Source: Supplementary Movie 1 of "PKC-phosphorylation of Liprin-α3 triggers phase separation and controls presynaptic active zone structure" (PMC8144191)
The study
The authors ask whether kinase signalling pathways regulate Liprin-α3, a protein of the presynaptic active zone (the site of neurotransmitter release). They use transfected HEK293T cells, a human cell line, and mouse hippocampal neurons.

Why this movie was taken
It follows live HEK293T cells expressing Liprin-α3 tagged with the fluorescent protein mVenus, before and after addition of PMA, a diacylglycerol analogue that activates protein kinase C. It is a single-panel confocal time-lapse. The only marker is mVenus-Liprin-α3; the display appears to be inverted grey scale, so darker should mean more tagged protein. No separate membrane or nuclear marker is described. The printed clock (apparently h:min:s) runs from -00:00:30 to 00:20:00, and the label "+ PMA" is shown by the last frame. With 124 frames this works out at about 10 s per frame (calculated, not stated). Scale bar 10 µm. Black boxes drawn by the authors mark two examples of interest.

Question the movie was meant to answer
Does the distribution of Liprin-α3 within the cells change after PMA is added, and if so, how, where and how soon?

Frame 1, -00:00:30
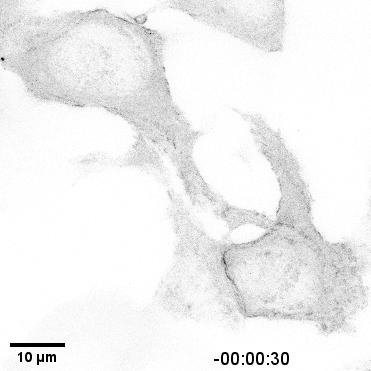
Liprin-α3 is resting mostly in the cytoplasm of these HEK293T cells, before PKC is stimulated. Liprin-α proteins are scaffolds: N-terminal coiled coils let them self-associate and bind partners such as RIM and ELKS, and C-terminal SAM domains bind others, so at a synapse they help assemble the active zone. HEK293T cells build no synapses, so they test what Liprin-α3 can do largely without its neuronal partners. PMA will mimic diacylglycerol, drawing conventional and novel PKCs to membranes through their C1 domains and activating them; the question is whether this kinase activity, probably by phosphorylating Liprin-α3, moves it.

At 30 s before time zero, mVenus-Liprin-α3 is spread finely through the cytoplasm and into the long processes, and is sparser over the large, pale central areas that are probably nuclei. Some already lines the cell edge, most strongly along one side of the lower cell where it appears to abut a dimmer neighbour. This may be membrane-associated protein, although overlapping edges could add to the signal. Only a few small puncta are visible, mainly at the margin of the upper cell, and the cytoplasm holds no prominent large clusters. This is the baseline: mostly dispersed, with a minor peripheral pool.

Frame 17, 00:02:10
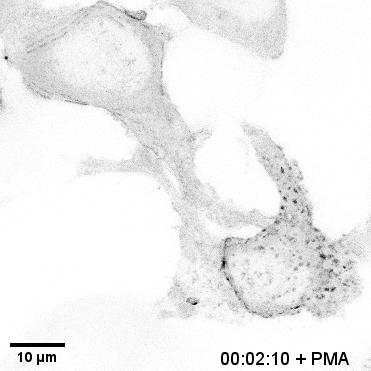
Liprin-α3 is condensing from its dispersed pool into discrete clusters in the lower cell, within a minute of PMA. Its thinner flank is already faintly mottled at time zero, and distinct puncta are clear there and at the base of the adjoining process by 50 s. From that base they spread outward along the process, sparing its tip, and they are still growing denser at 2:10. Smaller ones lie over the probable nucleus, perhaps on the cell surface above or below it. The cell also begins to pull in: its thin flank and the process tip each withdraw by about 1.5-2 µm.

This speed favours redistribution of existing protein over new synthesis. Probably PKC phosphorylates Liprin-α3 and strengthens its multivalent self-association, perhaps near membranes where PMA recruits the kinase. The puncta could be condensates, or protein recruited to vesicles; shape alone cannot decide.

The upper cell stays diffuse despite comparable cytoplasmic signal, so the response varies between cells. In the dim neighbour, a spot detectable before PMA opens by 1:40 into a ring about 1.5 µm across, more like protein lining a vesicle or bleb than a solid condensate.

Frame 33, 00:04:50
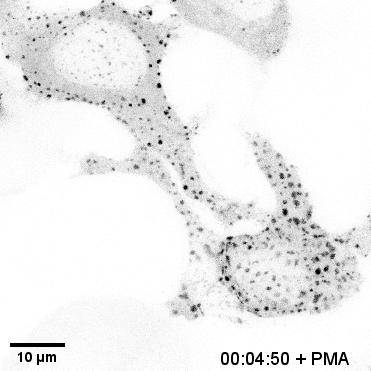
Liprin-α3 now condenses in the upper cell too, after a delay and then abruptly. That cell is still diffuse at 3:00, shows fine puncta at 3:30, and by 4:00 is studded with round clusters that enlarge by 4:50. The earlier difference between these two cells was therefore largely one of timing; a third cell, at the top, has only a few puncta by 4:50. Such a delayed, steep onset suggests a threshold, probably the point where enough Liprin-α3 is phosphorylated to self-associate, although PMA access or PKC level could also set the delay.

The upper cell's clusters favour its margins and thin processes, while the cytoplasm around the nucleus stays diffuse, supporting assembly near the plasma membrane, where PMA recruits PKC. In the lower cell, the continuous edge lining resolves into discrete puncta, and clusters become larger and rounder. That fits liquid-like condensates growing by recruitment or fusion, but roundness alone does not prove liquidity, and diffuse protein remains.

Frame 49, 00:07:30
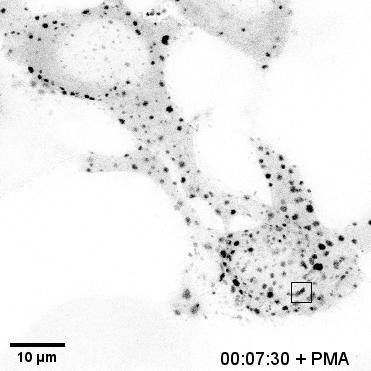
Liprin-α3 clusters are now growing rather than multiplying: in both the upper and lower cells their average area rises by roughly a quarter to a half, while their number hardly changes. Most of this growth therefore probably comes from recruitment of diffuse protein, with fusion adding to it. In the lower cell, the boxed pair of puncta is separate at 6:10, touching by 7:00 and one elongated body by 7:30. A larger pair nearby sits side by side at 6:10 and forms a single dense mass by 7:00. Merging is what liquid-like condensates do, since fusion lowers their surface energy, and it weakens the idea of rigid aggregates. However, neither body has rounded up yet, so docked clusters or tethered vesicles remain possible.

In the upper cell, the fine puncta over the probable nucleus thin out while clusters at the margin and in the processes enlarge, so ripening, in which large condensates grow at the expense of small ones, could also contribute. The top cell is responding weakly, with only a few distinct puncta, mostly near its edge, and most of its protein still dispersed.

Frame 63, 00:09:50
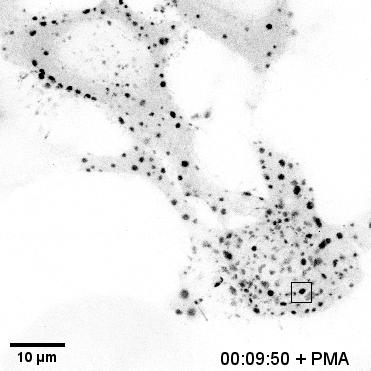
Liprin-α3 clusters now behave more like liquid droplets: merged bodies are relaxing toward round shapes. In the lower cell, the boxed body is still elongated at 7:50, shortens by 8:20, leaving a thin tail that breaks into small puncta, and is compact and nearly round by 9:00, staying so at 9:50. Surface tension would do this, and it strengthens the case for fusion over mere docking. In that cell's process, neighbouring puncta gather into one elongated mass by 9:00, which is more compact by 9:50. Other joined clusters remain irregular, so relaxation is not uniform.

The upper cell's clusters keep enlarging, many beaded along its margin, although they are hardly fewer. That margin is also withdrawing by a few micrometres, leaving fine strands dotted with Liprin-α3 outside it, probably retraction fibres. The top cell gains one larger cluster but stays mostly diffuse.

In the lower cell, the largest mass fades while puncta multiply over the probable nucleus; a focal shift toward the cell surface could explain both, so this need not be dissolution or new assembly. A Liprin-α3-rich crescent appears at its edge from 8:20, perhaps on a ruffle or bleb.

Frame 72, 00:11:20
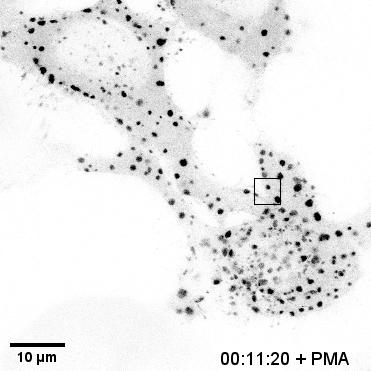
Liprin-α3 keeps coarsening by local mergers in the upper and lower cells, while slower assembly continues in the top cell. Along the upper cell's margin, two neighbouring beads become one elongated body by 11:20, and a nearby lobed pair is now a single mass. In the lower cell, an elongated cluster at the outer edge becomes round by about 10:30, and small puncta where the process meets the cell body give way to one dense cluster. This cluster and a smaller punctum are now boxed but remain separate.

The crescent noted earlier contracts into a compact spot, so it was more probably a condensate, perhaps spread along membrane, than simply a ruffle or bleb. Contact does not always mean fusion: one elongated body in the lower cell resolves into two side by side, so it was probably only touching or overlapping.

The top cell's clusters become larger and denser, especially along its edge, so its weak response is still building. Most of its protein remains diffuse.

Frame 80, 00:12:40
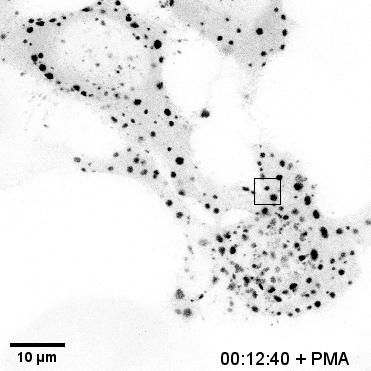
Liprin-α3 condensates are still coarsening, now apparently limited by how often neighbours meet. In the lower cell, the boxed cluster and smaller punctum draw closer, their centres moving from nearly 3 to about 2 µm apart, but they have not touched. Along the upper cell's margin, two well-separated beads come to lie side by side, while a lobed cluster nearby becomes nearly round and the elongated marginal body becomes more compact. This relaxation supports liquid-like behaviour in some condensates.

Others do not fit a simple fluid: a touching pair in the lower cell separates, and an elongated body there turns without rounding. Some may be tethered to membrane, incompletely fused or more viscous. Another large cluster in that cell sharpens by 12:10, but refocusing could explain this as well as recruitment.

The top cell shows a few more distinct puncta, mainly near its edge, suggesting slow continued assembly, although its protein remains largely diffuse.

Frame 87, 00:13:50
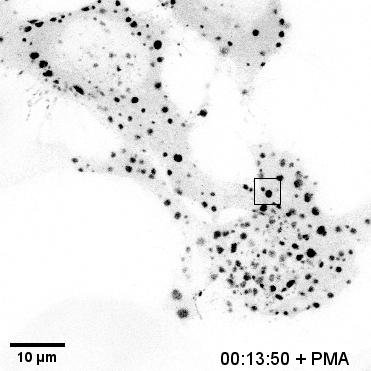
Liprin-α3 condensates go on merging locally, and the marginal clusters of the upper cell again give the clearest examples. Two neighbouring beads along its lower margin, about 2 µm apart, join by 13:00 into one tilted body that is still elongated at 13:50, and the side-by-side pair nearer its outer end becomes a single, still lobed mass. In the dim neighbour, a faint cluster is absorbed into the denser one beside it.

In the lower cell, two large elongated clusters become more compact, as surface tension would cause, but another near its base becomes more rod-like. This unevenness probably reflects fresh contacts, tethering or differing viscosity. The boxed pair closes from about 2 to 1.3 µm between centres, yet a narrow gap remains, so this is approach rather than fusion. It could reflect random diffusion or cell movement carrying them together; no attraction need be assumed.

The top cell gains no clear new puncta and some dim, perhaps through focus, so its slow assembly is not further supported here.

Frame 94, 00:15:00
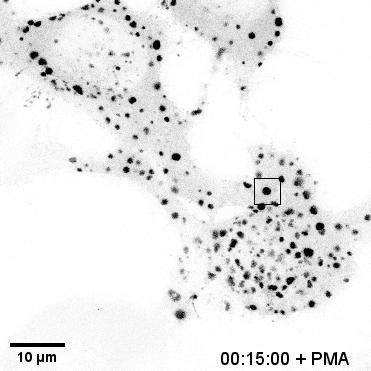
Liprin-α3 condensates fuse and round up like liquid droplets, and the boxed pair that was only approaching now completes the sequence. Its narrow gap is bridged by a neck at about 14:10. The joined body is pear-shaped at 14:30, shortens by 14:50 and is nearly round at 15:00. The product is only slightly wider than the larger parent, as expected when a small droplet's volume is added. Contact to rounding takes under a minute, against roughly two for the pair boxed earlier, so relaxation probably varies with droplet size, viscosity or tethering.

Not every cluster behaves this way. A rod-like body in the lower cell stays elongated, two small puncta near the box join without rounding, and a compact cluster on a thin process becomes elongated, perhaps stretched along membrane. In the top cell, one marginal cluster enlarges, through recruitment, fusion or focus, while most of its protein remains diffuse.

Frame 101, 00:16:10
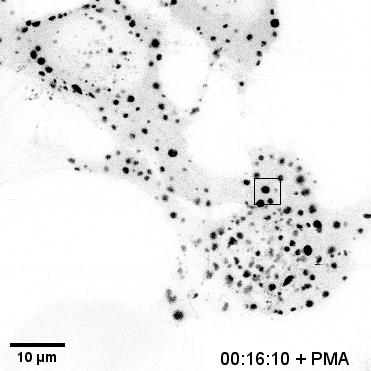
Liprin-α3 condensates continue to relax after merging, and the boxed fusion product stays compact and round throughout, as a stably merged droplet should. In the lower cell, the largest lobed body over the probable nucleus smooths into a nearly round one by about 15:50, and an elongated cluster near the base also rounds. The small joined body beside the box, which I said had not rounded, becomes compact by 16:10, so its relaxation was only slow. In the upper and top cells, a marginal cluster in each also grows rounder.

The exception is informative: near the base of the lower cell, a large cluster appears to join a smaller neighbour at about 15:10, yet the resulting spindle is still elongated a minute later. The boxed pair rounded within a similar time, so this body is probably more viscous, or pinned to membrane or another structure. Diffuse Liprin-α3 persists, most clearly in the top cell, with no new burst of assembly.

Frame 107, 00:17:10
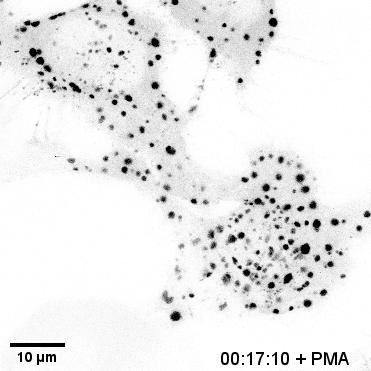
Liprin-α3 condensates keep relaxing, and the stubborn spindle near the base of the lower cell is slowly yielding: its length falls steadily from about 2.5 times its width at 16:10 to about 2 times by 16:50 and 1.7 times by 17:10. It is therefore not rigidly fixed in shape, and the gradual course favours slow, viscous relaxation over the firm pinning I proposed, although rotation could contribute. The boxed fusion product remains compact and round.

Contacts continue to form elsewhere. Along the upper cell's margin, two neighbouring clusters come into contact, while beads at its upper edge run together into thin, elongated bodies, perhaps because protein there spreads along membrane. In the top cell, an irregular marginal cluster becomes denser and better defined, through compaction, recruitment or focus.

Not all proximity ends in fusion: near the spindle, small puncta lie in a curved row yet remain distinct, possibly held along a membrane fold or filament. Diffuse Liprin-α3 persists, with no new wave of assembly or dissolution.

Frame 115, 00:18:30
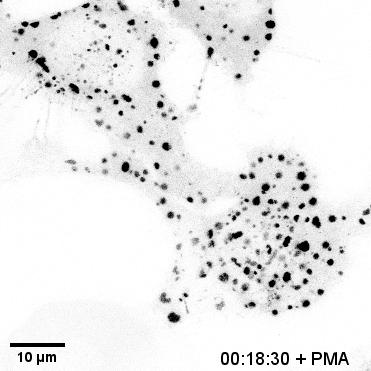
Liprin-α3 condensates are still coarsening through a fresh round of neighbour contacts. In the lower cell, two clusters on the side toward the dim neighbour join into one rod by about 17:50, and a smaller pair over the probable nucleus becomes a single elongated body by 18:30. Along the upper cell's margin, two neighbouring beads link up by 17:50. All three bodies remain elongated at 18:30, so contact is quicker than relaxation. In the side process between the upper cell and the dim neighbour, however, two similar clusters touch at about 17:30 and form a compact oval by 18:20, as fast as the boxed pair rounded.

The former spindle in the lower cell is now nearly round, further evidence for slow, viscous flow rather than fixed shape. The curved row beside it resolves into two separate bodies, so any support holding it was not permanent. A faint, straight streak of Liprin-α3 is also clear nearby by 17:50 and persists, partly fading; it may be protein along a membrane fold or filament. Diffuse protein remains, especially in the top cell.

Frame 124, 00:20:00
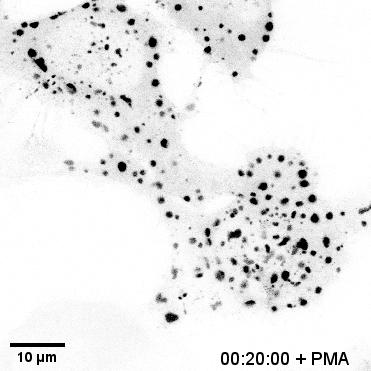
Liprin-α3 ends the movie in a condensed state that is still slowly remodelling, with condensates merging and relaxing as the diffuse pool thins further in the upper and lower cells. In the lower cell, a lobed cluster near the outer side becomes nearly round by 20:00, and a large cluster and its small neighbour join into one elongated body by about 19:00. The oval in the side process becomes slightly rounder, as do two clusters at the upper cell's margin. The top cell now holds well-formed round clusters too, carrying roughly a third of its signal, so it responded late rather than only weakly.

Fluid behaviour is still not universal. One lower-cell cluster becomes two-lobed around 19:10, then resolves into adjoining bodies; the rod joined at 17:50 stays elongated and knobbly, and a body at the upper cell's edge thins along the margin, probably wetting membrane. The faint streak largely fades, so it was transient.

Overall, PMA is followed by clustering within a minute in the lower cell and after more than three in the upper, then by minutes of growth and liquid-like merging. With no vehicle control or phosphorylation readout here, PKC's causal role remains an inference.

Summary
Liprin-α3 is a multivalent scaffold of the presynaptic active zone, here expressed in HEK293T cells, which lack synapses. At -0:30 it is mostly dispersed in the cytoplasm, with a minor pool at cell edges. PMA mimics diacylglycerol and recruits and activates PKC at membranes; phosphorylation then probably strengthens Liprin-α3 self-association. In worms, phosphorylation by another kinase, SAD-1, frees the Liprin-α homologue to condense by relieving autoinhibition (PMC10695385). The lower cell forms distinct puncta by 0:50. The upper cell stays diffuse until about 3:00, then fills with clusters by 4:00; the top cell starts after about 4:30 and builds slowly.

From about 5:00, clusters mainly grow: their average area at least doubles by 20:00, while their number falls by about a quarter in the lower cell, mostly after 10:00, changes little in the upper and rises in the top. Recruitment of diffuse protein probably drives much of this, with fusion adding to it. Many clusters touch, fuse and become round, as liquid-like condensates would: the first boxed pair touches by 7:00 and is nearly round by 9:00, and the second joins at about 14:10 and rounds by 15:00. Others relax slowly, stay irregular or separate again. At 20:00 clusters hold very roughly half the signal in the lower cell, two-fifths in the upper and a third in the top. Diffuse signal has fallen by about a third in the upper and lower cells, consistent with recruitment. Bleaching is an unlikely cause, since whole-cell signal rises and an out-of-focus cell does not dim.

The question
Yes: after PMA, Liprin-α3 moves from a mostly diffuse distribution into discrete condensates. They form in the cytoplasm and processes and, especially in the upper cell, along margins; some overlie the probable nuclei. Onset is within a minute in the lower cell, where faint mottling is already present at time zero, and about 3:30 in the upper. Comparing -0:30 with 7:30 shows the redistribution; 12:40 and 16:10 bracket the boxed fusion, and 20:00 shows clustering persists.

The movie answers how, where and how soon clearly for these few cells. It answers cause only partly: there is no vehicle control, PKC inhibitor or phosphorylation readout, and fusion supports liquid-like behaviour without measuring molecular exchange.

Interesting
Neighbouring cells respond at different times, and the upper cell responds abruptly while the top cell takes many minutes. This could reflect a threshold in phosphorylated Liprin-α3, or differences in PKC level or PMA access. The delay is clear; the threshold is a guess. Imaging a PKC activity reporter with Liprin-α3 across many cells and PMA doses would test it.

Condensates differ in fluidity: the second boxed pair rounds within a minute, a similar-sized spindle near the lower cell's base takes more than three, and some marginal bodies spread thinly. Viscosity, tethering or membrane wetting could explain this. I am fairly sure of the variation, not its cause. FRAP of individual condensates, with a membrane marker and fast z-stacks, would help.

The cells also pull in. The lower cell's long process retracts by about 6 µm, half of it by 5:00, into a blunt, rounded lobe, and the upper cell's margin withdraws, leaving strands dotted with Liprin-α3. PMA may be remodelling actin or adhesion, independently of condensation; in HeLa cells expressing PKCγ, a phorbol ester caused shrinkage that depended on PKC activity, though only after 30-60 min (PMC3978357). The shape change is clear, but spontaneous motility could cause it. Vehicle-treated cells, cells expressing mVenus alone, and an actin marker would separate these possibilities.

